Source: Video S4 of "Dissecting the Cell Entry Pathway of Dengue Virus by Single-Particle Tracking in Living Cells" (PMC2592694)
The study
The authors track single fluorescently labelled dengue virus particles (serotype 2, strain PR159 S1) in living BS-C-1 cells (African green monkey kidney) expressing fluorescent markers of endocytic structures, to study how the virus enters and travels through the cell.

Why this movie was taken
It is one of several close-up examples following an endosome that carries a virus particle. The cells co-express Rab5-eCFP (mainly early endosomes) and Rab7-eYFP (mainly late endosomes). Red is the virus, labelled in its membrane with the dye DiD, which is largely quenched until membrane fusion dilutes it and brightens the spot. Green is Rab7-eYFP. The Rab5 channel is not displayed; the authors state that the tracked particle colocalizes with Rab5 throughout. A white circle marks the tracked particle. Single panel; only frames with DiD and YFP excited simultaneously are included. Playback is 10× real time; no clock or scale bar is visible in the frames supplied, and the exact frame interval is not stated.

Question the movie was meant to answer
Does the Rab7 signal at the endosome carrying the circled virus change over time, and if so, in what manner?

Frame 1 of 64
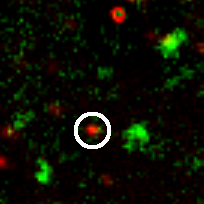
Dengue virus enters these kidney cells by endocytosis, and the endosome carrying it then has to mature. Rab5 and Rab7 are small GTPases that bind endosomal membranes in their GTP-bound form and recruit effectors: Rab5 supports early-endosome fusion and sorting, Rab7 late-endosome transport and fusion with lysosomes. In other work, cargo reaches Rab7 membranes either as Rab7 builds up on an endosome while Rab5 leaves, or through contact and fusion with an endosome already rich in Rab7. Acidification along this route triggers the dengue E protein to fuse the viral and endosomal membranes, which dilutes DiD and brightens it. The movie asks whether Rab7 on this one carrier changes, and whether gradually or in a step.

At the start, the circled virus sits in a carrier with little Rab7: its compact DiD spot has only a faint Rab7 fleck at one edge, barely above the scattered background. The authors place it with Rab5, so it is probably in an early endosome. Large Rab7-rich endosomes, perhaps clusters, lie nearby, the closest separated from it by a clear gap; another already overlaps DiD signal, so some virus has probably reached late compartments. Quenching is incomplete, so a visible spot does not by itself mean fusion.

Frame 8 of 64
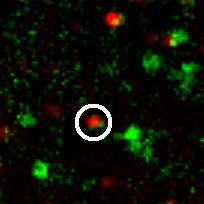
The virus carrier stays low in Rab7 over this interval, with no sustained build-up and no merger with a Rab7-rich endosome. A weak Rab7 fleck recurs at the edge of the DiD spot facing the large neighbour. It is clearest at frames 4 and 7, barely present at frame 3, and weaker again by frame 8, so these rises are flicker. Because it keeps returning on the same side while the carrier shifts only slightly, it may be more than background: perhaps a small Rab7 patch on the endosome, or a tiny Rab7 vesicle lodged against it.

The neighbouring Rab7 compartment changes shape repeatedly and, at frame 8, shows a faint extension toward the carrier, but a gap remains. Such reshaping suggests clustered endosomes being moved and tugged, probably by microtubule motors, which would give the carrier chances for contact. The circled DiD spot shows no lasting brightening, so there is no sign of viral membrane fusion yet.

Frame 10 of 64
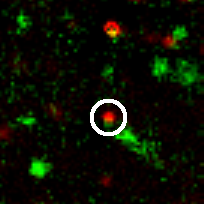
The virus carrier and the large Rab7 compartment are drawing together, and both contribute. The carrier makes most of its move first, shifting toward the neighbour's side by frame 9. The neighbour then stretches by frame 10 from a compact body with a trailing cluster into a streak pointing at the carrier. A directed shift followed by stretching along one line suggests motor pulling on microtubules, perhaps on a shared track, though no cytoskeleton is labelled here.

The weak Rab7 patch travels with the virus, overlapping its DiD spot at frame 9 and sitting beside it at frame 10. This favours a small Rab7 domain on the carrier, or a vesicle attached to it, over chance background, but the patch is not clearly growing. Dark space still separates it from the neighbour's tip, although the drawn ring hides part of the gap, so this is approach rather than demonstrated contact or fusion. DiD has not brightened, so viral fusion is not evident.

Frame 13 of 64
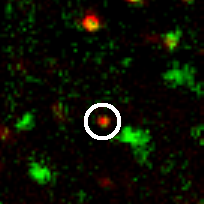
The two endosomes come close and then part without fusing. The Rab7-rich neighbour draws its streak into a compact body beside the virus carrier at frames 11 and 12. By frame 13 the carrier has moved back, the neighbour has broadened, and a dark gap lies between them. Endosomes commonly make such passing approaches, since fusion also needs tethers and SNAREs; whether these two touched cannot be resolved.

The carrier keeps its weak Rab7, now overlapping the DiD spot instead of lying beside it, on changing sides. This strengthens the case that Rab7 sits on the carrier or on a vesicle bound to it, but the signal shows no clear step or steady rise. DiD does not brighten, so viral fusion is not evident.

Elsewhere, another DiD spot and an adjacent Rab7 endosome come to overlap by frame 12, through fusion or stacking. The brightest DiD structure is strong enough to exceed the display range, which makes its centre look hollow, so the ring does not show dye spread around an endosome. Such brightness would fit a virus already dequenched, or several particles together.

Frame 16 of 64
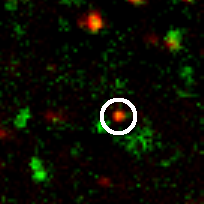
The Rab7 compartment beside the virus appears to split up. By frame 14 a compact, bright endosome stands out from a dimmer cluster. At frames 15 and 16 that bright body is gone from its place, while a smaller Rab7 patch appears under the carrier and then on its far side. The simplest reading is that one endosome left the cluster and slid past the carrier, probably motor-driven, though the ring hides part of the path and a different vesicle could have come into focus. The remaining cluster becomes dimmer and more diffuse.

The carrier shifts sharply by frame 14, then only drifts. Its Rab7 goes from an edge patch to overlapping the centre of the DiD spot at frames 15 and 16. This may be a modest gain, perhaps from contact during the pass, but two frames do not establish a step. DiD shows no dequenching jump.

Elsewhere, the pair that overlapped at frame 12 partly separates again at frame 14, favouring contact or stacking over complete fusion.

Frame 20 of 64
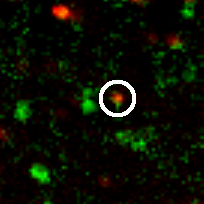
The virus carrier passes another close encounter with a Rab7-rich endosome without merging. That endosome slides up along the carrier's flank by frame 17, stays close through frame 19, then lies clearly apart at frame 20 as the carrier, nearly stationary until then, makes a quick move away from the diffuse Rab7 cluster. A pause followed by a jump suggests intermittent motor-driven transport.

The central Rab7 overlap at frames 15 and 16 did not persist: Rab7 weakens and returns to one edge at frames 17 to 19, so it was not a stable gain. At frame 20, Rab7 spreads over the DiD spot and forms a short tail trailing the direction of travel, perhaps a tubule pulled from the endosome or an attached vesicle, but only one frame shows it. DiD does not brighten.

Elsewhere, a Rab7 endosome stretches off a DiD spot and separates by frame 19, leaving a weak Rab7 patch with the virus. This could be membrane fission or simply the parting of docked endosomes.

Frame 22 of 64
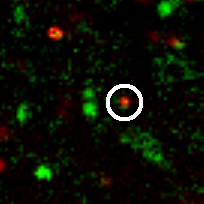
The virus carrier loses the extra Rab7 seen at frame 20, so that gain was transient rather than the start of conversion to a late endosome. By frame 21 the tail is gone and the DiD spot has almost no Rab7 over it; at frame 22 only weak flecks return along its edges. A short tubule that retracted or pinched off, or a small vesicle that detached, would fit. The carrier pauses, slipping back slightly, then steps away from the two-lobed Rab7 endosome on its flank, widening the gap, as intermittent motor-driven transport would. DiD does not brighten.

A large Rab7 endosome elsewhere puts out a thin extension at frame 21 and is compact again at frame 22, so brief tubulation, probably from motor pulling, is plausible here.

The brightest DiD structure moves across the cell and again alternates between solid and hollow from one frame to the next, which is display overflow of a very bright spot rather than a change in its membrane.

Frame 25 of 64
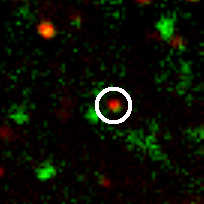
The virus carrier reverses direction and comes back toward the Rab7-rich endosome it had been leaving. It barely moves through frame 24 while that endosome edges closer, then jumps toward it by frame 25, leaving a narrow gap partly hidden by the ring. A pause and then a fast reversal suggests opposing motors such as dynein and kinesin, or a switch of tracks, though neither is labelled.

The two-lobed neighbour loses its compact upper lobe by frame 23. Only diffuse Rab7 remains there, so the lobe may have been a separate endosome that spread out or left focus.

The carrier's Rab7 stays weak and fluctuating: a patch at one edge at frame 23, almost none at frame 24, then a patch on the side away from the neighbour at frame 25. That position argues against Rab7 transfer from the neighbour. DiD shows no lasting brightening.

Elsewhere, a large Rab7 endosome travels up against a DiD spot by frame 25, another approach without demonstrated fusion.

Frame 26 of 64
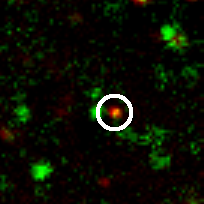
The virus carrier now has Rab7 over much of its DiD spot, a modest rise from the edge patch at frame 25. Most of it still lies on the side away from the Rab7-rich neighbour, so a small Rab7 domain shifting on the carrier, or an attached vesicle moving over it, explains it better than mixing with that neighbour. Similar overlap at frames 15 and 16 faded, so one frame does not establish a lasting gain. DiD does not brighten.

The carrier moves along the neighbour's flank, toward the diffuse Rab7 cluster, and ends level with the neighbour. Faint Rab7 reaches inward from the neighbour's side, but the ring hides the junction, so contact is possible and fusion is not shown. The diffuse cluster rearranges, with one arm ending close to the carrier.

Elsewhere, the large Rab7 endosome that reached a DiD spot stays against it, and Rab7 patches now surround that spot. This could be continued docking or early membrane mixing.

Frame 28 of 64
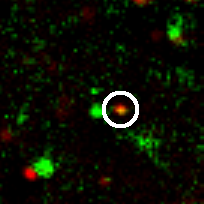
The virus carrier keeps its modest Rab7 signal for three frames, slightly longer than the overlap at frames 15 and 16, but does not build on it. Rab7 spreads thinly over most of the DiD spot at frame 27, no longer mainly on the far side, then concentrates at its centre and lower edge at frame 28. This fits a small domain moving on the endosome, or an attached vesicle, and remains too weak to call conversion. The carrier edges along, then slightly away from, the compact Rab7 endosome beside it, which stays distinct, so the close pass did not become a merger. DiD shows no dequenching jump.

Elsewhere, a bright DiD spot appears abruptly at frame 28 beside a large Rab7 endosome. Rapid transport or entry into focus is likely; dequenching of a previously undetected virus is possible but unproven. The Rab7 endosome docked on another DiD spot overlaps it at frame 27, then leaves it at one edge, favouring continued docking over mixing.

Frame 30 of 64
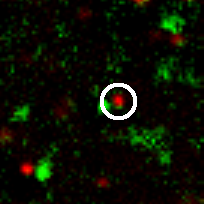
The virus carrier and the compact Rab7-rich endosome come closer than at frame 28, and Rab7 on the carrier peaks and then falls. At frame 29 the neighbour covers most of the closing distance, and Rab7 overlaps nearly the whole DiD spot, its fullest overlap so far. By frame 30 only a small patch at one edge and faint flecks remain, so the overlap begun at frame 26 was not a stable gain. Full fusion should have left the carrier's Rab7 high. Brief contact or an attached Rab7 vesicle shifting position fits better.

At frame 30 the carrier jumps away along the neighbour's flank, and the neighbour shifts the same way but less, staying close. This could reflect a shared microtubule track or a tether, though a narrow dark gap persists. DiD shows no dequenching jump.

Elsewhere, the bright DiD spot that appeared at frame 28 persists but parts from its Rab7 neighbour, and another Rab7 endosome pulls off its DiD spot, so docked endosomes here often separate unmerged.

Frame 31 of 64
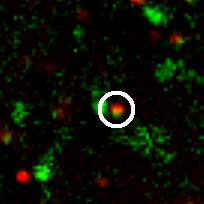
The virus carrier regains Rab7 within one frame of losing it. The small edge patch left at frame 30 now covers about half of the DiD spot, on the side facing the diffuse Rab7 cluster. Because it brightened at the same edge, this is probably Rab7 already on the carrier, or a vesicle still attached to it, growing or turning into view. A dark gap separates the patch from the compact neighbour on the flank, so direct transfer from that neighbour is not supported. Earlier overlaps of this size faded, so this is not yet a lasting gain.

The carrier moves toward the diffuse cluster, while the neighbour stays roughly in place and spreads the other way. They slide past each other, which weakens the shared track or tether suggested at frame 30. DiD does not brighten.

Elsewhere, a large Rab7 endosome moves off a DiD spot that keeps its own weak Rab7 patch, again parting without complete merger.

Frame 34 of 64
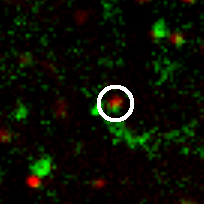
The virus carrier keeps a weak Rab7 patch on the same edge for four consecutive frames, the side toward the diffuse Rab7 cluster. The patch shrinks at frames 32 and 33, then projects slightly beyond the DiD spot at frame 34. This persistence supports a small Rab7 domain or an attached vesicle, but there is still no step or steady rise that would indicate conversion.

Rab7 membranes gather around the carrier at frame 34. The compact neighbour slides along its flank toward the cluster, and the diffuse cluster, spread out at frame 33, draws into a chain ending just outside the ring. Motor pulling on linked endosomes or tubules could do this. The carrier retreats from the cluster through frame 33, then slips back a little. A dark gap remains inside the ring, so fusion is not shown. DiD dims and becomes uneven, the opposite of dequenching, perhaps from a focus shift.

Elsewhere, the bright DiD spot rejoins the large Rab7 endosome it had parted from, so contacts here are repeatable.

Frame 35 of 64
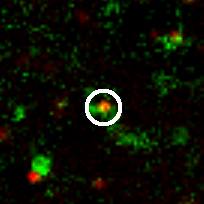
The virus carrier makes its closest contact yet with the compact Rab7-rich endosome. It jumps toward that neighbour, which stays almost in place, and the dark gap between them disappears. Rab7 now runs continuously from the neighbour into the near half of the DiD spot, where the two signals overlap strongly. In earlier approaches a gap remained or the ring hid the junction; here the junction is visible inside the ring.

Docking, or the start of membrane fusion, is the likeliest reading. The neighbour is still a distinct body beside the virus, however, and overlap within the resolution limit cannot show that the membranes have joined. If they fuse, Rab7 should stay with the virus as it moves; earlier overlaps faded within a few frames. The carrier's move also takes it away from the diffuse cluster, making that a less likely source of this Rab7. DiD recovers from its dim state at frame 34, without a clear dequenching jump.

Elsewhere, a large Rab7 endosome spreads toward an adjacent DiD spot and partly overlaps it, leaving a fainter DiD patch behind.

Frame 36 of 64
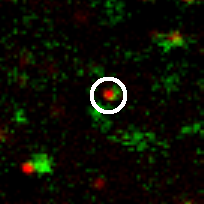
The virus carrier pulls away from the Rab7-rich endosome it met at frame 35, taking little of its Rab7, so that contact was probably brief docking or overlap rather than full fusion. The carrier makes a quick move away while the neighbour stays near its old position, and dark space reopens between them inside the ring. Rab7 no longer covers the near half of the DiD spot. A weak patch remains on the opposite side, extending just beyond the virus. Faint Rab7 already lay on that side at frame 35, so this is probably the carrier's own domain or attached vesicle. A kiss-and-run exchange of a small amount of Rab7 cannot be excluded.

The neighbour spreads into a dimmer trail toward the diffuse cluster, perhaps stretched by motors. The DiD spot looks less mixed with Rab7, without a clear dequenching jump.

Elsewhere, the bright DiD spot slides around the flank of its large Rab7 endosome and stays beside it, suggesting docking that allows movement along the surface.

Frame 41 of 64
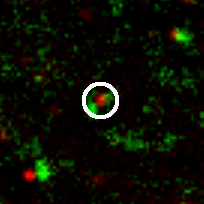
The virus carrier and the compact Rab7-rich endosome return to close contact after their parting at frame 36. The carrier first moves farther away at frame 37, while the neighbour draws from its dim trail back into a compact body. The carrier then comes partway back at frame 38 and pauses. By frame 41 both have shifted inward, the carrier more, and the neighbour lies within the ring, almost against the DiD spot. Repeated returns to the same partner suggest a loose tether or shared microtubule track, reviving an idea weakened at frame 31.

The carrier's Rab7 persists mainly on its far side. It roughly doubles over the DiD spot at frames 39 and 40, while the neighbour still lies outside the ring, then is again mostly an edge patch at frame 41, even though the neighbour is now closest. Rab7 is therefore neither building up steadily nor tracking the neighbour's distance. The neighbour remains distinct at frame 41, making docking likelier than completed fusion. DiD does not brighten.

Elsewhere, the bright DiD spot stays beside its Rab7 endosome throughout without lasting mixing, showing that such pairing can last without merger.

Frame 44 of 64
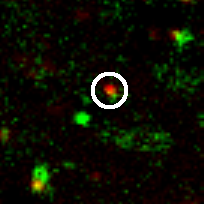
The virus carrier and its Rab7-rich neighbour separate again, so the close contact at frame 41 was docking or near-contact, not completed fusion. The carrier leads at frame 42, moving off while the neighbour shifts only slightly. They hold nearly still through frame 43, then move in opposite directions by frame 44, leaving a wide gap. The neighbour leaves as a bright, compact body, with no sign of having given up much Rab7. Opposing moves suggest independent motor pulling, and any tether between them must be loose or have broken.

The carrier keeps its Rab7 patch in all these frames, which strengthens the case for its own domain or a firmly attached vesicle. The patch shifts around the virus from one flank to the underside, perhaps because the endosome rotates, but it does not build up. DiD shows no dequenching jump.

Elsewhere, the bright DiD spot that had stayed beside its Rab7 endosome moves to one end of it and overlaps strongly with Rab7 at frames 43 and 44. This could be fusion or tighter docking; whether the overlap lasts will help decide.

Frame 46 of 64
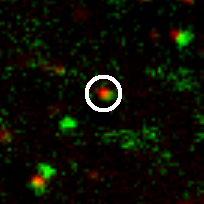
The virus carrier's Rab7 becomes broader as its former partner keeps leaving, so that neighbour is an unlikely source. The neighbour moves off quickly by frame 45 and then slows, still bright. The carrier shifts less, partly in the same direction, and a wide dark gap remains.

Meanwhile, the compact Rab7 patch at the carrier's edge in frame 45 spreads by frame 46 over about half of the DiD spot and slightly beyond it, on the side away from the neighbour. Its persistence there fits Rab7 on the carrier itself, or on a bound vesicle, that is growing or turning into view. Similar overlaps have faded, so one frame is not a lasting gain. DiD shows no dequenching jump.

Elsewhere, the strong overlap that began at frame 43 holds through frame 45 but weakens at frame 46, when the large Rab7 endosome draws off. Some Rab7 stays around that DiD spot, favouring docking, or partial exchange followed by separation, over complete fusion.

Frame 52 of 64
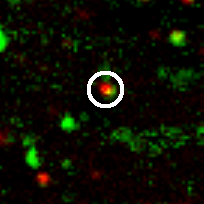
The virus carrier now holds Rab7 longer than in any earlier overlap, so this may be the first lasting gain. Rab7 overlaps about half of the DiD spot in every frame from 46 to 52, always mainly on the side away from its former partner. That Rab7-rich neighbour stays bright and well separated, and no other large Rab7 endosome touches the carrier. Gradual Rab7 recruitment, or a small Rab7 vesicle docked or fused there, fits better than merger with a late endosome. The level fluctuates without climbing steadily. The carrier drifts slowly, then moves slightly faster at frame 52, and the Rab7 goes with it.

DiD also becomes modestly brighter from frame 47, by roughly a fifth, and stays so, while other DiD spots do not. This is far from a fusion jump; a better focal position of this carrier would do it, and so would slight dye dilution.

Elsewhere, the large Rab7 endosome overlaps its DiD spot again at frames 47 and 48, then pulls off, leaving almost no Rab7 there by frame 52, so docking is likelier than fusion. Another adjacent pair comes to overlap almost completely by frame 52, through fusion or stacking.

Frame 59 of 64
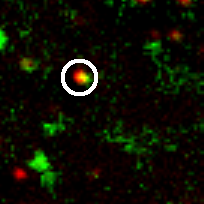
The virus carrier makes its sharpest Rab7 gain so far while sitting almost still, then keeps that Rab7 through a fast run, strong evidence that it is physically attached. Rab7 first draws into a compact edge patch at frames 53 and 54. Over frames 55 and 56 it brightens and comes to cover nearly the whole DiD spot, the strongest overlap yet, and total Rab7 on the carrier more than doubles from frame 53. It then settles, at about three-quarters of that peak, from frame 57. No large Rab7 endosome is near, and the former partner stays well separated as it spreads and dims, so rapid recruitment or fusion of a small Rab7 vesicle, perhaps the edge patch itself, fits better than merger with a late endosome.

The carrier jumps away by frame 59, probably motor-driven, with Rab7 mostly on the trailing side. That is the side it already held at frame 58, so the run need not have placed it there. DiD continues its slow brightening, without a dequenching jump.

Elsewhere, the pair that overlapped almost completely at frame 52 separates at frames 58 and 59, leaving weak Rab7 with the virus, so stacking or docking is likelier than complete fusion.

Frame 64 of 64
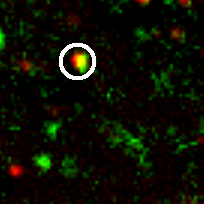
The virus carrier builds up Rab7 to its strongest level in the movie, probably as its endosome matures toward a late endosome. After moving quickly through frame 60 and partly doubling back by frame 61, the carrier nearly stops. Over frames 61 to 64, Rab7 rises by about half, intensifying across one side of the DiD spot and extending beyond its edge. No large Rab7 endosome approaches, so merger with a late endosome is not supported. Together with persistence since frame 46, this rise favours progressive recruitment, although fusion of small Rab7 vesicles could contribute. Rab7 keeps the same side when the carrier reverses, so it is not simply dragged behind; a domain on the endosome or an attached vesicle fits.

Because the authors report Rab5 throughout, the carrier probably holds both GTPases, an intermediate state rather than completed conversion. DiD also brightens over these frames, by about a third, to its highest level. The rise is progressive and far smaller than the abrupt flare expected when dye floods an endosomal membrane, so viral fusion is not demonstrated; better focus or early dye dilution could cause it.

Elsewhere, another DiD spot overlaps Rab7 at frame 61 but mostly loses it afterward, a contrast with the carrier's sustained gain.

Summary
Dengue virus travels inside an endosome that must gain Rab7 to become a late endosome, while motors carry it and neighbouring endosomes dock on it or fuse with it. The frame interval is not stated, so times are frame numbers.

At frame 1 the carrier had only a Rab7 fleck at one edge. Through frame 45 its Rab7 flickered, with gains around frames 15–16, 20, 26–29, 35 and 39–40 that faded. The carrier repeatedly met a compact Rab7-rich endosome, most closely at frames 35 and 41, and parted each time (36, 44) with little lasting gain. From frame 46, Rab7 overlapped the virus more persistently. It drew back to an edge patch at 53–54, rose sharply at 55–56, and followed the carrier through a fast run by frame 59. Over frames 61–64 the carrier nearly stopped and its Rab7 rose to the movie's highest level. The authors report Rab5 throughout, so the endosome probably ended with both GTPases. DiD brightened slowly from about frame 47, to roughly 1.7 times its opening level, without the abrupt flare expected of viral fusion.

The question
Yes: Rab7 on the virus-carrying endosome increases. Averaged over the virus, its displayed signal in frames 61–64 is about 4.5 times that in frames 1–10. The rise is progressive overall but uneven: flicker until about frame 45, a modest sustained gain from 46, a quick gain at 55–56, then further strengthening over 61–64. No merger with a large Rab7-rich endosome accompanies it; the close contacts at 35 and 41 were followed by separation. In the authors' companion example of joining a Rab7-positive endosome (Video S5), Rab7 instead rises from near its starting level to several-fold higher within about five frames as a Rab7 body comes against the virus, and then holds. The contrast favours progressive recruitment here.

The movie answers clearly that Rab7 rises, but only partly how. Fusion of small Rab7 vesicles could contribute, particularly at 55–56, and a firmly bound vesicle is possible. Focus could add to it, since DiD rises too, but DiD rises much less and other DiD spots do not brighten; the display clips bright DiD, so its rise is a minimum. Rab5 is not displayed, and the movie ends before a plateau, so completed conversion cannot be judged.

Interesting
Rab7 stays mainly on one side of the virus late in the movie, even at frame 64, and keeps that side when the carrier reverses. It could be a membrane domain or a bound vesicle; channel delay during motion is unlikely, because excitation was simultaneous and the offset did not flip. Moderately sure of the asymmetry, unsure of its cause. Super-resolution or correlative electron microscopy, with a channel-registration control, would test this.

The carrier and one Rab7-rich endosome met and parted repeatedly (about frames 29–44). A loose tether or shared microtubule track could hold them near each other; in other cells, HOPS is the likely tether between late endocytic organelles, which can also exchange content briefly and part (PMC8186482). Fairly sure of the encounters, unsure of the link, since the neighbour's identity could change between frames. Labelling microtubules, depleting HOPS tethers and comparing with simulated chance encounters would help.

Both clear late gains in Rab7 (55–56 and 61–64) came while the carrier was nearly still, and the level held between them during fast movement. Pausing might favour recruitment or small-vesicle fusion, or Rab7 effectors might change motor engagement. Low confidence: one particle, long earlier pauses brought no gain, and focus could contribute. Aligning many tracks to Rab7 onset, with dynein or RILP inhibited, would test the order.

